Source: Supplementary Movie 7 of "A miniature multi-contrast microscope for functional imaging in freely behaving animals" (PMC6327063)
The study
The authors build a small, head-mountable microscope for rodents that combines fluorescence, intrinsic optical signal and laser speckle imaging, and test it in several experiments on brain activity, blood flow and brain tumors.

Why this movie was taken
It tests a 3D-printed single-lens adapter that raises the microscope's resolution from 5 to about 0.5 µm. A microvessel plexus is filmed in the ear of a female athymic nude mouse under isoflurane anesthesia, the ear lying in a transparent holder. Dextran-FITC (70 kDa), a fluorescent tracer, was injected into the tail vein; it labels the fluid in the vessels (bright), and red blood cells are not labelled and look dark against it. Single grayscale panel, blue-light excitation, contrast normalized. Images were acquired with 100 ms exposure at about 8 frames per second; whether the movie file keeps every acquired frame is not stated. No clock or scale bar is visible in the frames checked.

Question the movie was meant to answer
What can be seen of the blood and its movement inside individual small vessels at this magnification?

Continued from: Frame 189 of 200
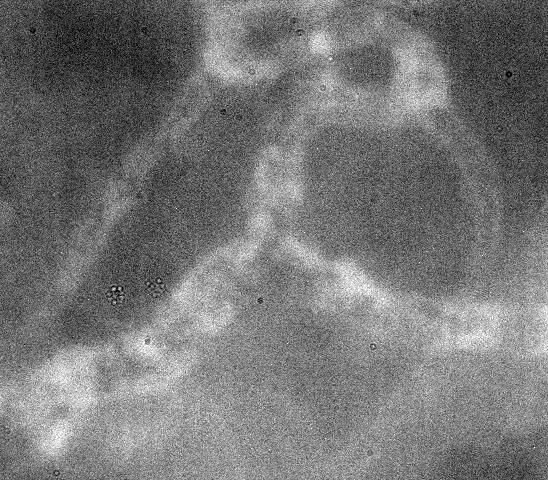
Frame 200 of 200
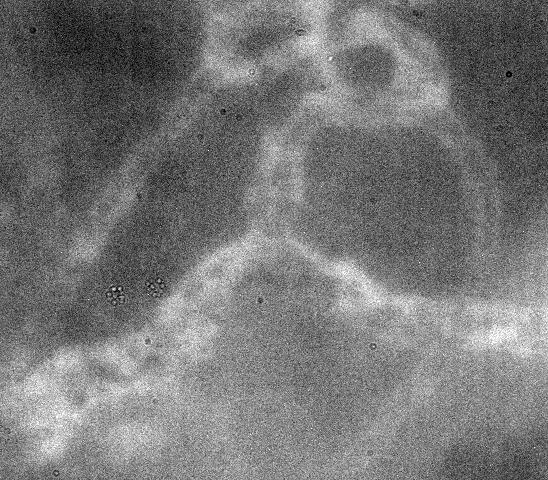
The branch keeps supplying both exits, so the junction still divides flow as the movie ends. Its plasma packet descends behind a dark band that briefly crosses the mouth. The band then disappears, and plasma forms a continuous arch into both vessels. The dark zone beneath the arch persists, so lingering red cells remain possible. Dimmer, mottled blood follows down the branch, consistent with the predicted red-cell-richer load.

In the reversed limb, a bright plasma clump moves about 0.4 diameter farther from the junction. The stretched dark core resolves into a slanted band and a smaller round core, favouring a separating red-cell group over deformation of one cell. The outflow slug gains roughly half a diameter, much as before.

Upstream, a plasma clump crosses the ring's lower limb toward the branch, while plasma from the connecting loop brightens the ring's upper arc. In the feeder, a dark gap follows the plasma's trailing edge upward. Red-cell and plasma packets, and even flow reversal, can therefore be followed here, although single cells are not securely identified.

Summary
Endothelial tubes in the ear skin carry blood as alternating plasma-rich stretches (dextran-FITC) and dark, probably red-cell-rich zones. Times assume 8 frames per second with every frame kept, so the movie spans about 25 s. A thin feeder carries plasma up to the loops and a second, curved vessel delivers to the ring's outer corner. The ring passes packets along its lower limb into a branch, with some blood climbing the ring's inner arm. The branch meets two other vessel segments at a junction. For about the first 11 s (to about frame 90) the branch and, in irregular surges every 13–22 frames, the other limb fed the outflow. Between surges the limb stalled or slipped back, the branch sped up and the outflow slowed. From about frame 90 the limb's contents moved backward, paused near frames 125–130, then retreated steadily to the end, covering roughly four limb diameters. Over the same period the branch ran roughly one and a half times as fast as at first, and outflow fell to under a third of its early pace. The confluence had become a divider supplied by the branch. What drove the switch is not visible.

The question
The movie answers this largely for direction and relative speed, and only partly for single cells. Plasma and dark domains can be followed inside individual vessels, showing merging, splitting, pulsing and reversal. Frames 7–18 show slow transport and the second inflow; frames 25–70 show the limb's surges alternating with the branch; frames 90–113 show the onset of reversal, and frames 146–200 show dark cores moving away from the junction in order. Discrete cores are visible, for example within the limb near frame 100 and at frames 157 and 200, but whether each is one red cell, a group or another unlabelled cell is unsettled. If the round core near frame 100, about a quarter of the limb's width, is one mouse red cell of about 6 µm, the limb would be roughly 25 µm wide and early outflow only some tens of µm per second. This is a guess, because no scale bar or confirmed frame timing is available and cells at different depths overlap. Leakage cannot be judged from the out-of-focus glow.

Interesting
First, the limb reversed without visible tissue movement. Because the branch sped up while the outflow slowed, a fall in pressure at the limb's far end explains the pattern better than a rise in branch pressure or a blocked outflow. The earlier surges show the same coupling. I am confident of the reversal and moderately so of this reading; arteriolar tone, anesthesia, breathing or pressure from the holder could lie behind it. Self-sustained flow oscillations are another possibility: models predict them where a redundant vessel links two flow paths [PMC9270315]. Longer recordings of the limb's far end, with breathing and blood pressure monitored and the mount loosened, would separate these.

Second, a dark zone persisted at the dividing point from about frame 172. Red cells may linger there, as reported at vessel bifurcations in vivo [PMC13351919], or an unlabelled leukocyte may have lodged; the zone is as dark as the tissue, so a change of focus or depth remains possible. My confidence is low to moderate. Separately labelled red cells and leukocytes, with a focal series, would test this.

Third, plasma repeatedly brightened the ring's outer corner and then spilled toward the branch. The curved vessel and the ring's upper arc both deliver there, so unequal packets from two supplies may create the fluctuations. I am fairly confident of the fluctuations and of both deliveries, less so of their shares. Counting labelled red cells in each supply would test it.

